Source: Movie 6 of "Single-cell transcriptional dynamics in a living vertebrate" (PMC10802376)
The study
The authors set up MS2-MCP labelling of nascent RNA in living zebrafish embryos, with light sheet microscopy and automated nuclear tracking, to measure transcription of the segmentation clock gene her1 in single cells.

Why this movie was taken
It sets the measured transcription signal beside a protein level calculated from it. After a title card, two 3D renderings of the same embryo (her1-MS2; MCP-mNeonGreen; h2b-mScarlet) run side by side, covering presomitic mesoderm and tailbud during somitogenesis. Nuclei are gray. Left: nuclei false-coloured by her1-MS2 spot intensity (scale 0.0-0.3). Right: nuclei false-coloured by predicted Her1 protein (0.0-0.6), computed with a linear production and decay model starting from zero; no protein was imaged. Stacks were taken every 1 min at 28 °C; some time points were lost and removed. The printed clock (min) counts from the start of acquisition, about the 15-somite stage. Scale bar 100 µm. Orientation is not labelled.

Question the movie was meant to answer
Where and when do nuclei carry her1-MS2 signal, and how does the predicted protein pattern compare with it in space and time?

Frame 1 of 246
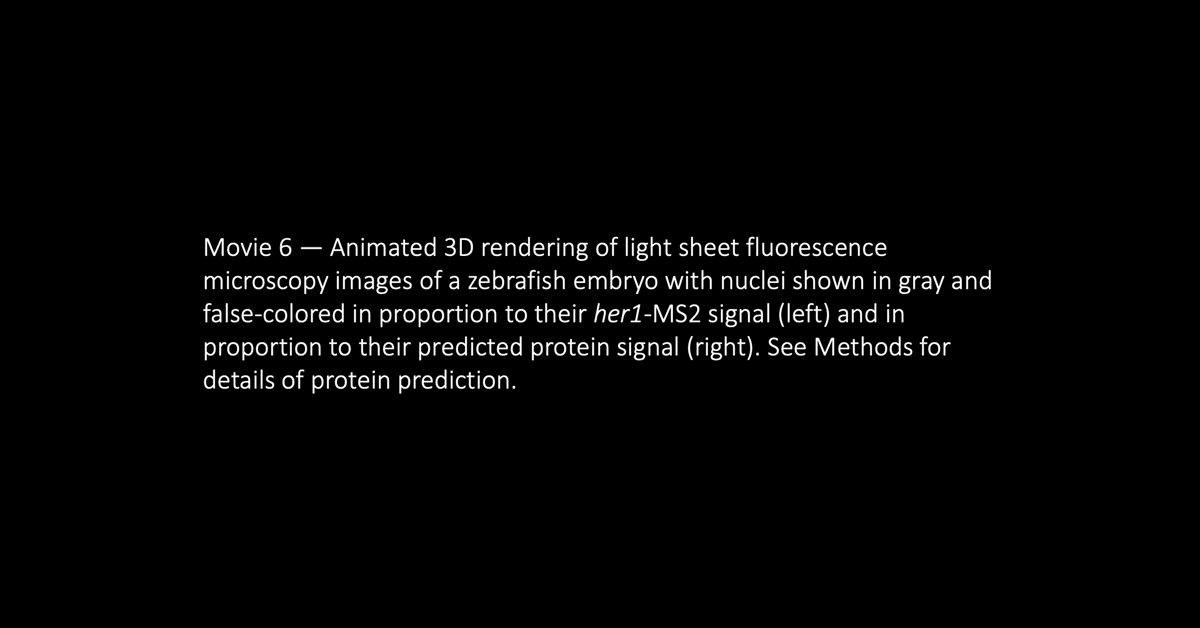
The presomitic mesoderm and tailbud of a zebrafish embryo at about the 15-somite stage hold the segmentation clock, in which each cell switches her1 on and off. Her1 protein, working with partners such as Her7, is known from other work to repress its own gene; the delays of transcription, splicing, export and translation, together with rapid loss of mRNA and protein, turn that feedback into oscillation. Delta-Notch signalling keeps neighbours in step. Cells slow their cycles as they are displaced anteriorly, so expression sweeps forward as waves and stops where somites form, roughly every half hour at 28 °C.

In this embryo, nascent her1 transcripts carry MS2 stem-loops that bind MCP-mNeonGreen, so a nuclear spot reports ongoing transcription rather than accumulated mRNA, and h2b-mScarlet lets each nucleus be followed. The predicted protein integrates each cell's transcription and decays, so it should lag behind and smooth the bursts. Because it starts from zero, its first values will underestimate any Her1 already present. Being calculated from the signal, it cannot independently test the feedback.

Only the title card is showing, so no nuclei are visible and the clock's phase cannot yet be read.

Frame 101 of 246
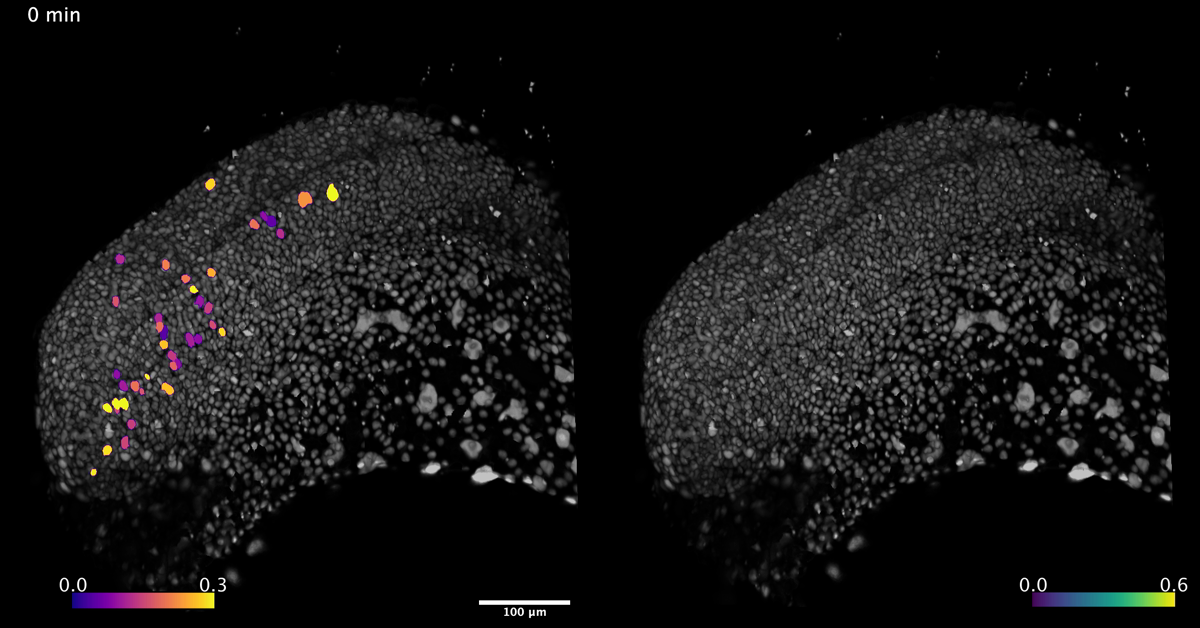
At the start of acquisition, a few dozen nuclei are transcribing her1, while most of the densely packed nuclei around them carry no scored signal. The active cells form a loose, broken band about 400 µm long, with a few outliers, and this is probably a group of cells in a similar clock phase. Without an orientation label, one time point cannot show which way the activity is travelling.

Within the band, neighbours range from barely active to the top of the scale. If they share a phase, this unevenness probably reflects her1 being transcribed in bursts, though small phase differences or missed weak spots could also contribute. Silent nuclei may be repressed, between bursts, below detection, or outside the clock tissue.

No nucleus yet has any predicted Her1, even where transcription is strongest. That is the model's zero starting point, not evidence that the embryo lacks Her1; real protein from earlier cycles was probably present.

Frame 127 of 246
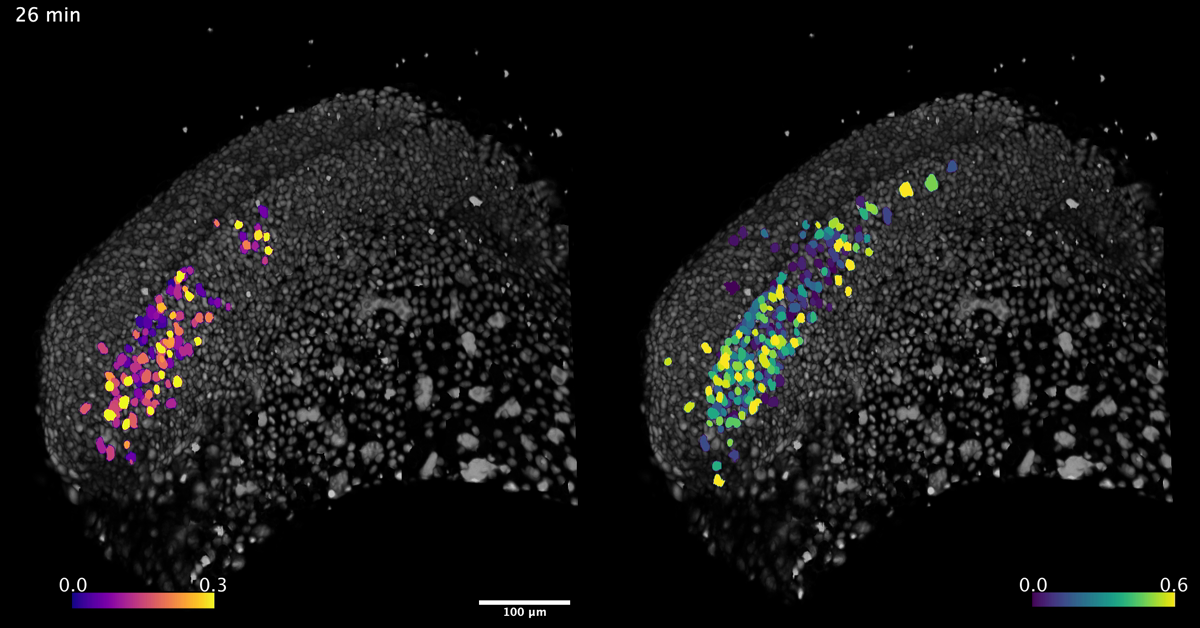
The clock has moved on: one round of her1 transcription contracts into a group of cells far from the tissue's rounded end while another starts near that end. By 9–13 min active nuclei concentrate in the distant group, which then thins. From about 14 min nuclei near the rounded end switch on again, half-way up at 16 min and dense by 18 min, and by 26 min that activity reaches farther along the band. Successive nuclei switching on, rather than cells migrating, best explains this spread, because the tissue itself moves only about 10 µm in that time. If waves run from posterior to anterior, as known from other work, the rounded end is the tailbud side.

Predicted Her1 follows. The distant group is strongest around 15–22 min, after its transcription has peaked, and the rounded end fills at 22–26 min while its nuclei are still transcribing. Between them, many nuclei are low by 26 min, as decay outpaces production. The earliest rise partly reflects the zero start. Protein accumulating in actively transcribing cells fits delayed repression, but cannot test it.

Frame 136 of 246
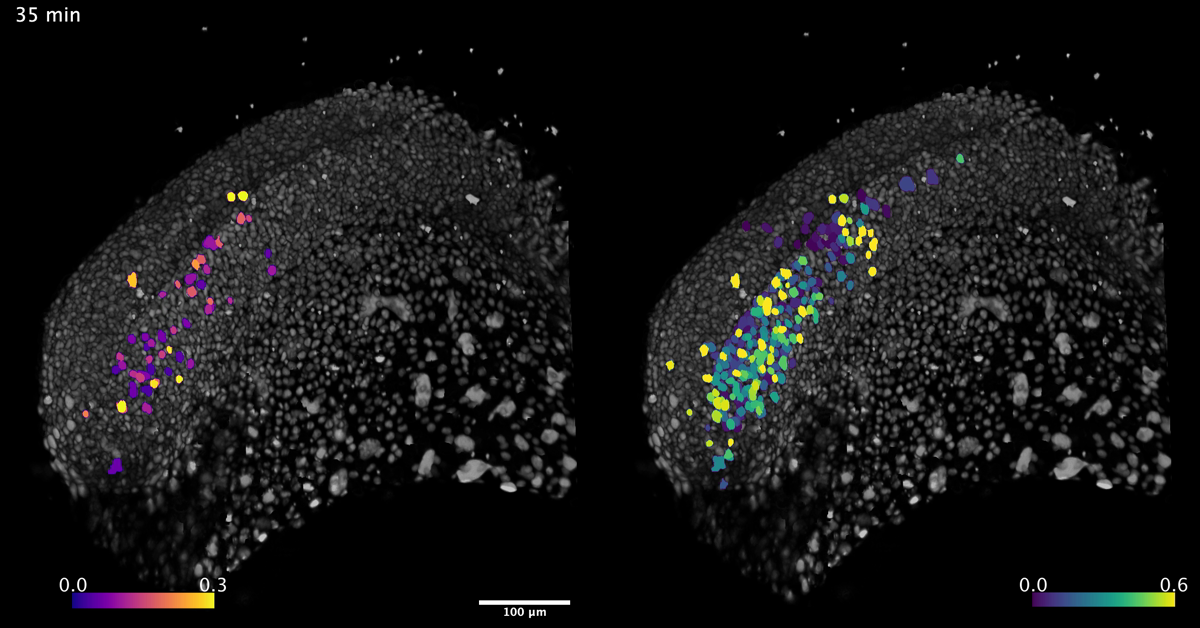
The posterior cells are switching her1 off while the wave's front moves on. At 26 min, nuclei near the rounded end fire densely and many strongly. They then drop out one by one: by 32 min about half as many are active, though those remaining are still strong, and only by 34–35 min are most of them weak, about 20 min after this round began. Meanwhile a sparse string of nuclei turns on in the formerly silent gap, nearly reaching the more anterior group, which is itself fading except for an adjacent pair that stays strong from 29 min. This progression away from the rounded end supports its being the tailbud side.

Predicted Her1 stays high in the posterior cells after transcription has dropped, as expected of a product that accumulates and then decays. Most silent nuclei in the gap have almost no predicted protein as transcription enters it. Falling transcription amid high Her1, and onset where it is low, are what delayed self-repression would produce, but the match holds for the tissue more than for single cells: at 26–36 min posterior nuclei still firing carry about as much predicted Her1 as silent neighbours. Repression itself is not measured here. The scattered strong nuclei among weak neighbours probably reflect bursts or imperfect synchrony.

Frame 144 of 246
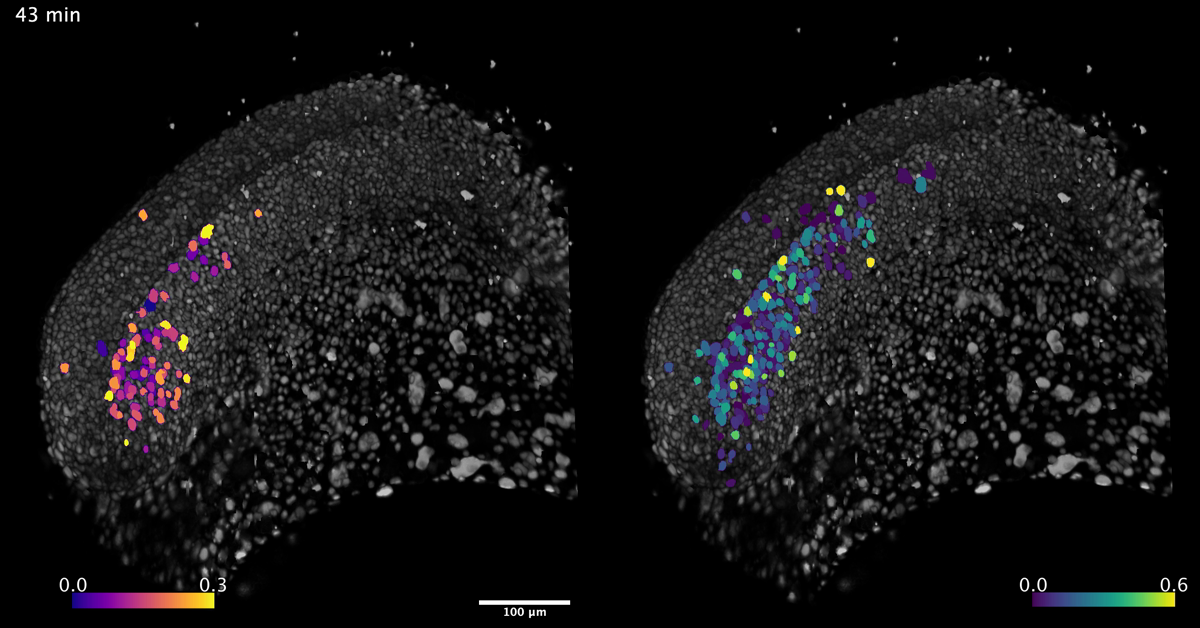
The posterior cells have started a second round of her1 transcription while the first is still travelling anteriorly. Their activity stays sparse through 39–40 min, with strong and weak nuclei mixed, then dozens switch on within two or three minutes, reaching half of the coming peak by 43 min. The previous round reached that point at 16 min, so the interval is about 27 min, close to the expected clock period. Such a quick, grouped onset fits neighbours kept roughly in phase, with Notch coupling a probable contributor. Most of the newly active nuclei fire at low or middle strength, and about a fifth near the top of the scale.

The earlier wave now occupies a small group of nuclei farther anteriorly, strongest at its leading end by 42–43 min, with a thinly active stretch behind it. The strong anterior pair has fallen silent.

Predicted Her1 has dropped across the posterior, to less than half its level at 28 min, leaving mostly low to intermediate nuclei as transcription resumes. That is the order expected if decay releases repression. Around the advancing wave, some formerly low nuclei now carry intermediate protein, while the silenced pair retains high levels.

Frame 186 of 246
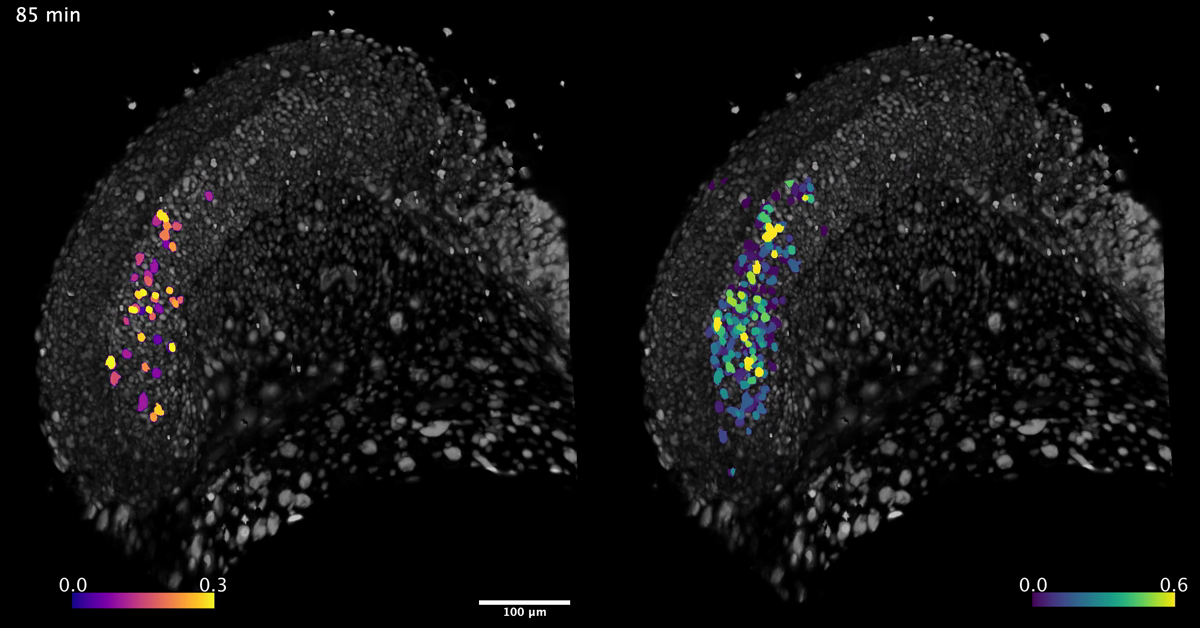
The clock reaches its strongest firing and then completes another cycle. The second round peaks at about 45–50 min, when posterior and middle nuclei fire together in the largest numbers so far; by 59 min it has spread up the band, mostly weakly, and it thins through 62–66 min. Posterior nuclei switch on again from 68–69 min and are dense by 72–75 min, about 26 min after the previous onset, so the rhythm persists, but this third round engages only about half as many cells at its peak. By 85 min the posterior is sparse again and activity is scattered farther anteriorly.

Successive waves coexist. The first wave's remnant, a small strong cluster at the anterior end at 53–59 min, dwindles to a few nuclei and disappears by about 68 min, while the second reaches the anterior band as the third begins. This fits anterior cells lagging as their cycles slow.

Predicted Her1 follows posterior transcription by about 7–8 min, a quarter to a third of a cycle rather than a mirror image. It is high across the band at 52–60 min, lowest posteriorly around 70–72 min when transcription has already resumed, and partly rebuilt by 78–85 min. Such a lag is compatible with delayed repression, though it is set by the model, and levels remain uneven between neighbours, probably from bursting.

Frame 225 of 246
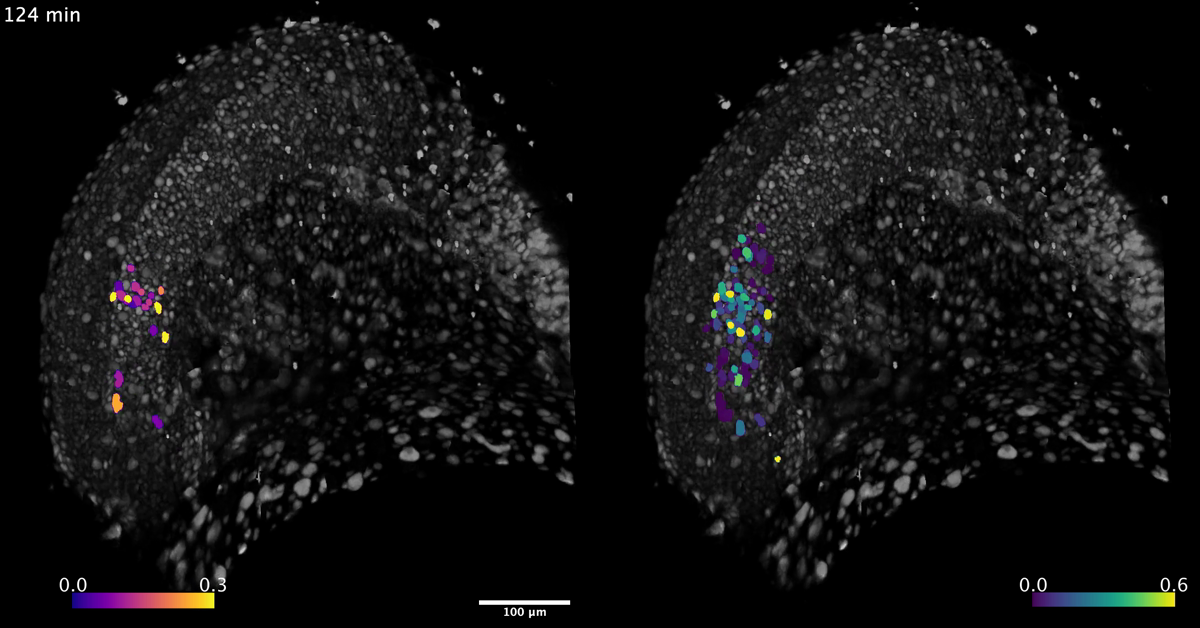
The clock completes another cycle, but in a shorter territory with fewer active cells. At 98 min the third round is concentrated anteriorly, strongest in a tight group at its trailing edge. After near-silence around 90 min, posterior nuclei start a fourth round from about 97 min, about 30 min after the previous onset, and most fire weakly. That activity leaves the posterior and gathers into a compact anterior band by 121 min, where nuclei fire more strongly, as the third wave's last nuclei fall silent. By 124 min a few posterior nuclei are active again, too few to call a fifth round.

The anterior limit of her1 activity has receded toward the tailbud. Measured on the moving tissue, each wave has ended about 40–60 µm behind the one before, a step that would fit one somite leaving the oscillating zone per cycle, though no somite boundary is resolved here. The rounded end keeps extending, and by 117–124 min a gap opens between it and the yolk, probably the tail beginning to lift off, which also marks this end as the tailbud.

Predicted Her1 is low posteriorly at 98 min, then rises only modestly to a maximum near 107 min. By 124 min it is highest around the anterior band and low again behind it. Fewer nuclei carry any prediction: most fade to near zero first, as in cells that have stopped firing, but some vanish at high values, as lost tracks would.

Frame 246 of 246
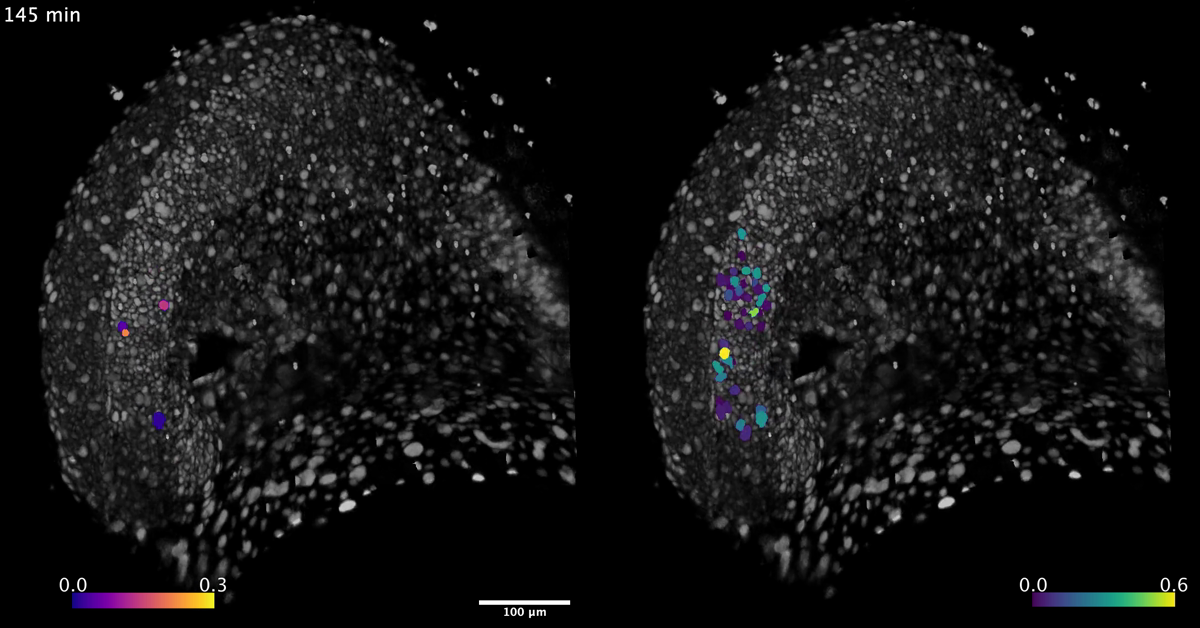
The fourth wave stalls and goes out at the anterior end, while the fifth round reaches only a handful of cells. The compact anterior band still fires strongly at 128–131 min while its nuclei advance only slightly, as expected where cycles slow before segmentation. About six nuclei remain at 135 min, several of them strong, and all are silent at 136 min. So abrupt a loss, with the tissue itself continuous, may be partly failed spot detection. A lone strong nucleus farther anteriorly is scored only from 136 to 139 min, too brief and isolated to be a wave. Behind the band, scattered posterior nuclei stay active from 124 min, and by 138 min the strongest are a small cluster midway along the band. That is consistent with a sparse fifth wave moving anteriorly, but at most four nuclei are active at any time from 140 to 145 min.

Predicted Her1 peaks in the anterior band around 131–138 min, outlasting transcription, then decays to mostly low or intermediate levels by 145 min. A midway nucleus is now high, near the recent firing.

At about 20 somites, zebrafish normally keep segmenting, so this near-silence probably does not mean the clock has stopped. Lost tracks or missed spots are likely contributors; bleaching is possible, although the band's last nuclei were still strong, and real weakening cannot be excluded.

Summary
Presomitic mesoderm cells run the segmentation clock. In other work, delayed repression of her1 by Her proteins generates the oscillation, Notch signalling keeps neighbours in step, and cycles slow anteriorly, producing waves. In this embryo, posterior her1 transcription rose near 16, 43, 69 and 99 min, a period of about 27 min (intervals 26–30 min). The round at 45–50 min engaged the most cells. Each round spread or shifted anteriorly through successive nuclei switching on, and old and new waves coexisted, as at 43 min. Each wave ended about 40–60 µm closer to the tailbud than the last, measured on the moving tissue; the fourth stalled and was silent by 136 min. Predicted Her1 followed posterior transcription by about 7–8 min, and was low near 70–72 and 98 min as her1 resumed. From the third round on fewer nuclei fired and the active territory shortened. A sparse fifth round may have started near 124 min, but only a few nuclei were active at 145 min. Signal loss probably contributed, since zebrafish normally keep segmenting at this stage.

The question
The movie clearly shows where and when her1 is transcribed at tissue level: in a band of presomitic mesoderm, in repeated waves from the posterior toward the anterior (frames 127–225). Orientation is unlabelled, but the rounded end extends and a gap opens between it and the yolk from about 117 min, as expected of the tailbud. Predicted Her1 occupies the same band but lags, is broader, and persists after transcription stops. Frame 127 shows both high in the posterior and frame 144 renewed transcription amid mostly low to intermediate protein; by frame 186 transcription is sparse there while protein has been partly rebuilt. The comparison is only partly answered: the lag, a quarter to a third of a cycle, follows from the model; early values reflect the zero start; and repression is untested. It also holds better for the tissue than for single cells, since at 26–36 min firing and silent posterior neighbours carried similar predicted Her1. The last frames are too sparse to judge.

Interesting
1. Active nuclei were stronger where each wave ended than where it began, most clearly in the fourth round (mean about 0.60 of the colour scale in the anterior band, 0.44 posteriorly). Her1-YFP peaks also usually rise from cycle to cycle as cells slow in the embryo (PMC11643631), so anterior cells may transcribe longer or at higher rates. Confidence is moderate; uniform bleaching alone would not predict it, but the colour scale saturates. Quantify burst duration and amplitude along tracked cells, with a constitutive MS2 control.

2. Strong nuclei repeatedly sat beside weak or silent ones, even during grouped posterior rounds (18–26 and 44–51 min), when an active nucleus's strength did not predict its neighbours'. That argues against a smooth phase gradient as the source. Bursting is probable; cell-by-cell phase differences and missed spots remain possible. Confidence is high in the unevenness, low in its cause. Compare the two her1 alleles within single nuclei, whose onsets differ by about 3 min in other work (PMC4654481), and neighbour correlations with and without Notch inhibition.

3. The active territory shortened and its nuclei dwindled. The stepwise retreat of wave ends would fit one somite forming per cycle. The dwindling may reflect reporter loss, lost tracks, failed detection or real weakening: the last anterior nuclei went silent together between 135 and 136 min, and about a fifth of the nuclei that lost their prediction did so at substantial values. Confidence in the retreat is moderate, in the cause of the dwindling low. Co-image somite boundaries, count tracked nuclei over time, and measure endogenous her1 by in situ hybridisation in imaged and unimaged siblings.

